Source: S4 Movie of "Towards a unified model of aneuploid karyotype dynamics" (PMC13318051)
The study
The authors use diploid budding yeast (Saccharomyces cerevisiae) to measure how often cells lose and regain whole chromosomes, the fitness costs, and how chromosomes missegregate in mitosis.

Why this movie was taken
It is one of a set following one chromosome 4 centromere region through division. The strain carries a galactose-inducible promoter beside one copy of the chromosome 4 centromere (URA3-GAL1p-CEN4); galactose, used here, drives transcription intended to disrupt that centromere's kinetochore assembly. A tetO array beside it is bound by TetR-GFP, marking the locus as spots; Tub1-mRuby2 (alpha-tubulin) marks microtubules and the spindle. Three side-by-side panels: one channel in white, one in cyan, and their merge. No labels are printed; from appearance, white is probably tubulin and cyan TetR-GFP. The methods state spinning-disk z-series every 3 min, shown as maximum projections; the file has 5 frames, and whether they are consecutive is not stated. No clock or scale bar is visible in the frames checked.

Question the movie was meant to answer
Where do the marked loci go, relative to the spindle and the two cell compartments, as a cell divides in galactose?

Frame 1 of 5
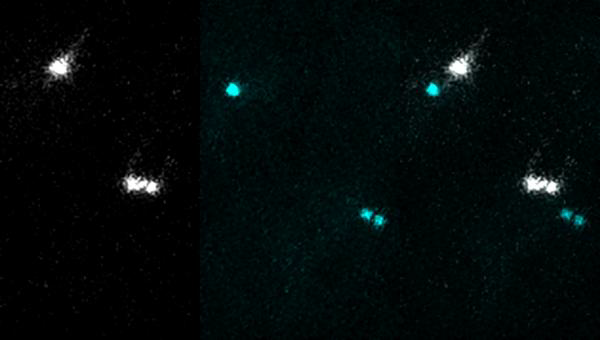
Budding yeast segregates its chromosomes inside an intact nucleus. Spindle pole bodies set in the nuclear envelope nucleate the spindle inside and astral microtubules outside, which orient the spindle toward the bud. Each centromere builds a kinetochore that normally binds a single microtubule, so sister centromeres biorient and sit close to the spindle axis until anaphase. In this diploid, galactose drives transcription into one CEN4, which should cripple its kinetochore while the homolog keeps a normal one. TetR-GFP beside that centromere shows whether its sisters are still captured and shared between mother and bud.

Two microtubule structures are present, in two separate cells. The lower one is a short, two-lobed Tub1 bar, consistent with a bipolar spindle before anaphase. Very faint diffuse TetR-GFP fills a rounded compartment that holds the whole brighter nuclear haze, probably the mother, and a dimmer compartment beyond the spindle, probably its bud. The marked locus is resolved into two spots, so the sisters have probably replicated and separated locally, yet both lie off the end of the spindle, toward one side of the mother nucleus. That fits lost or weak attachment: in another GAL-CEN strain, about a third of metaphase cells had two off-axis foci (PMC4851351). The upper cell holds a compact tubulin focus, an unseparated pole or a spindle too short or tilted to resolve, with a thin, probably astral, microtubule. Its single TetR-GFP spot sits off the focus and is at least 1.6 times as bright as either sister in the lower cell, which favours two unresolved sisters over one locus.

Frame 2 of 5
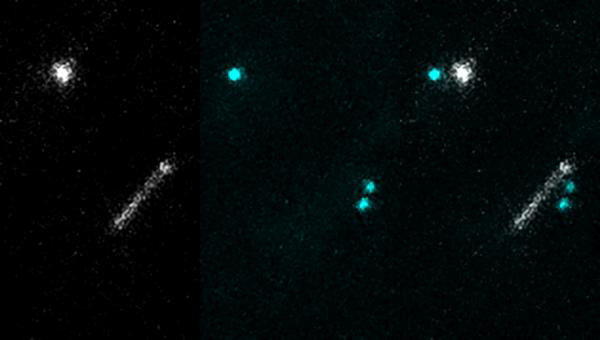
The lower cell has entered anaphase without visibly pulling its marked CEN4 sisters apart. Its Tub1 spindle has more than doubled in length, swung to a new angle that points along the mother-bud axis and thinned to a dim rod. This fits kinetochore microtubules shortening while motors such as Cin8 slide the remaining interpolar microtubules apart. At anaphase, separase normally cuts cohesin and bioriented sisters travel to opposite poles; in the companion glucose cell they already sit in opposite halves of a spindle of similar length. Here the two TetR-GFP spots have separated only slightly and remain together beside one half of the spindle, off its axis. This strengthens the case for lost or weak attachment, though both sisters loosely tied to the nearer pole would look similar. Anaphase going ahead suggests that the checkpoint was not holding this cell, perhaps because a disassembled kinetochore cannot signal. The diffuse TetR-GFP haze still marks the nucleus in the probable mother and now also appears beyond the sisters, so the half beside them probably faces the bud while the sisters themselves are still on the mother side.

The upper cell keeps its compact tubulin focus and single locus, which has shifted around the focus, so it shows no sign of anaphase. Its thin microtubule has faded almost to background, as expected for a dynamic astral microtubule or one mostly out of view.

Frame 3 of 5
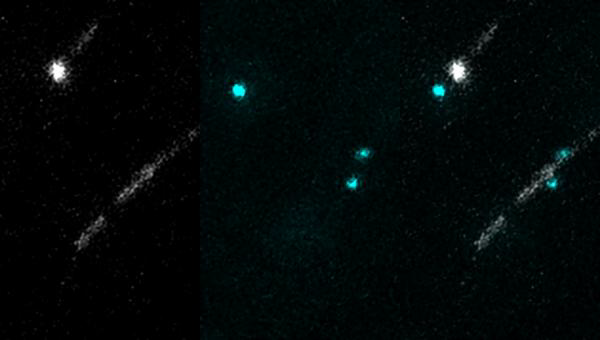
The lower cell's spindle has kept elongating, and its poles are outrunning the marked CEN4 sisters. The Tub1 array is now about twice its previous length and reaches the edge of the view, so its bud-directed pole is no longer seen. Sliding motors in the overlap zone probably drive this, but tubulin is nearly as bright in the stretch by the mother-side pole as in the longer middle stretch, so the overlap cannot be singled out. A short gap between those two stretches could be a sparse or out-of-focus part of the array, or the start of breakage.

The TetR-GFP spots are almost twice as far apart and both now lie beside the spindle. Yet neither has joined a pole: both trail in the bud-directed half of the visible spindle. Diffuse TetR-GFP suggests that the leading sister is near the bud neck and the other still inside the mother, away from the main haze of the mother nuclear lobe. Attached centromeres are normally reeled close to their poles by this stage, so the lag weakens my earlier alternative of both sisters being held by the nearer pole. More likely they are loosely attached or unattached, and nuclear movement carries them. Whether both will reach one compartment is still open.

The upper cell's tubulin focus remains unelongated. A thin, probably astral, microtubule again stands out beside it, while its single locus has shifted around the focus.

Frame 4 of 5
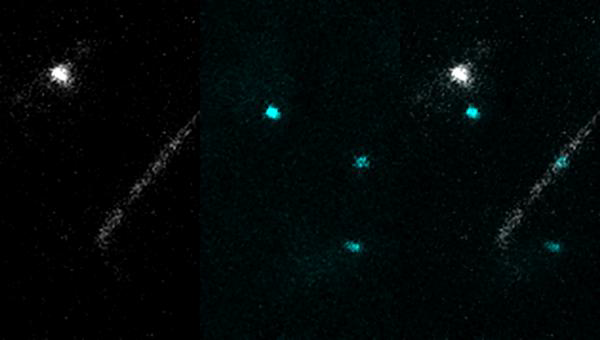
The lower cell's marked CEN4 sisters have finally come well apart during late anaphase, so at least the region near the centromere is probably no longer held together by cohesin; the arms, which carry no marker, could still be linked. If the nearer spots are paired between frames, one TetR-GFP sister barely moved and lies over the spindle, probably near the bud neck. The other has moved back toward the mother-side pole, to about a fifth of the visible spindle's length from it. It sits well to the side of that pole, at the edge of the diffuse TetR-GFP haze that marks the mother nuclear lobe. A normal kinetochore would be gathered close to a pole, so this sister was probably carried by bulk nuclear movement or a weak, late attachment. Because both sisters were in the mother before anaphase, this looks more like a return into the mother nucleus than delivery to a new compartment. One sister is thus probably in the mother, while the other's destination is open.

The Tub1 spindle is nearly continuous again, with only a weak stretch where the gap was, so that gap was not lasting breakage.

The upper cell's focus stays compact, with faint, probably astral, fibres on two sides. Its locus has swung around and moved farther from it, consistent with loose tethering.

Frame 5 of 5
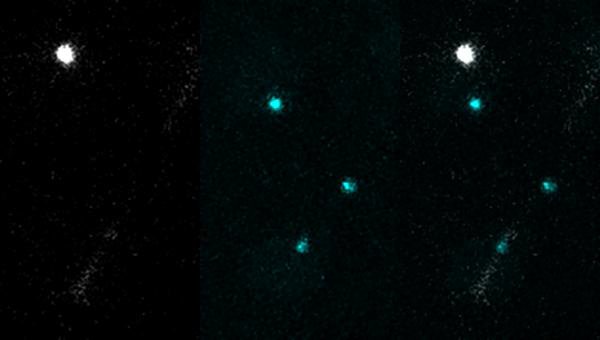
The lower cell has probably disassembled its anaphase spindle, the step by which budding yeast leaves mitosis. The nearly continuous Tub1 rod has given way to two faint, well-separated arrays with no detectable tubulin between them. The upper focus stays bright, so bleaching is an unlikely cause. Interpolar microtubules probably lost their overlap and shrank back toward the poles, a step known from other work to need Aurora B (Ipl1) in budding yeast (PMC3718339). The remnants could also include astral microtubules.

The CEN4 sisters end up unequally placed. One TetR-GFP spot now overlaps the inner part of the lower array, inside the compact nuclear haze, so it has probably settled in the mother nucleus. The other lies in the tubulin-free gap, about midway between the arrays and outside both main haze lobes, a lag that fits poor kinetochore attachment. It has shifted slightly toward the mother-side array and is probably near the neck. With the neck itself not resolved and no later frame, its final compartment is open: entry into the bud would give 1:1 segregation, return to the mother 2:0 missegregation.

The upper cell still shows no anaphase, but its locus has moved farther still from the focus.

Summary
Budding yeast divides its intact nucleus with kinetochore microtubules that carry centromeres poleward and interpolar microtubules that push the poles apart. Here, galactose-driven transcription should weaken one CEN4 kinetochore. If the frames are consecutive at 3 min, they span 0-12 min.

At frame 1 (0 min), the lower cell had a short Tub1 spindle and two TetR-GFP spots, probably sisters, lying off its end in the probable mother. By frames 2-3 (3-6 min) the spindle had elongated greatly, while both sisters lagged together beside its bud-directed half. By frame 4 (9 min) one sister had moved back to the edge of the mother nuclear haze, well to the side of the spindle; the other lay over the spindle, probably near the bud neck. By frame 5 (12 min) the spindle had probably disassembled, with one sister inside the mother nuclear haze and the other between the two remnants. Weak or absent attachment, followed by nuclear movement or late capture, would explain this. The upper cell showed no anaphase; its locus moved around and then away from a compact tubulin focus.

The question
The movie answers this partly. Relative to the spindle, the marked sisters start off its end (frame 1), trail together in one half during anaphase (frames 2-3), then separate late (frame 4). One ends on a tubulin remnant within a nuclear haze and the other in the gap between remnants (frame 5). In the companion glucose movie of this strain, the sisters instead sit in opposite halves early in anaphase and near opposite poles later. This supports galactose-dependent impairment, but one cell per condition does not prove that transcription caused it.

Relative to mother and bud, very faint diffuse TetR-GFP gives a tentative answer. Both sisters begin in the compartment that first holds the whole nuclear haze, probably the mother. One ends in that compartment's nucleus. The other stays near the probable neck and is not seen to join the bud nucleus. The neck is not sharply resolved, the bud-side pole leaves the view, and the movie ends too early, so both 1:1 and 2:0 outcomes remain possible.

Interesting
First, one sister apparently moved from beside the bud-directed spindle half back to the mother nuclear lobe within one interval (frames 3-4), while the other stayed behind. Late microtubule capture, nuclear flow or recoil of stretched chromatin could do this. Companion galactose movies with labelled histone show chromatin bridges between nuclei, so linked arms could also hold a sister near the neck, but chromatin is not labelled here. The separation is clear; the pairing of spots and the cause are uncertain. Faster imaging with kinetochore, chromatin and pole markers would help.

Second, the sisters were already resolved before anaphase, though off the spindle (frame 1). In other studies, tension separates bioriented centromeres and transcription can displace cohesin, so either weak biorientation or loosened cohesion is possible. In another GAL-CEN strain, two off-axis foci were common in metaphase, and lagging anaphase foci often lay in the mother near the neck (PMC4851351), as probably here. Confidence in the cause is low, because projection hides depth. Measuring spot spacing with and without galactose, and with microtubules depolymerised, would separate these.

Third, the upper cell's locus moved from close beside the tubulin focus to nearly twice as far away (frames 3-5). It may have lost its tether to the pole, or the nucleus may have rotated. Confidence is moderate for the movement and low for the cause. Tracking it in 3D alongside a normal centromere and a nuclear-envelope marker would distinguish them.

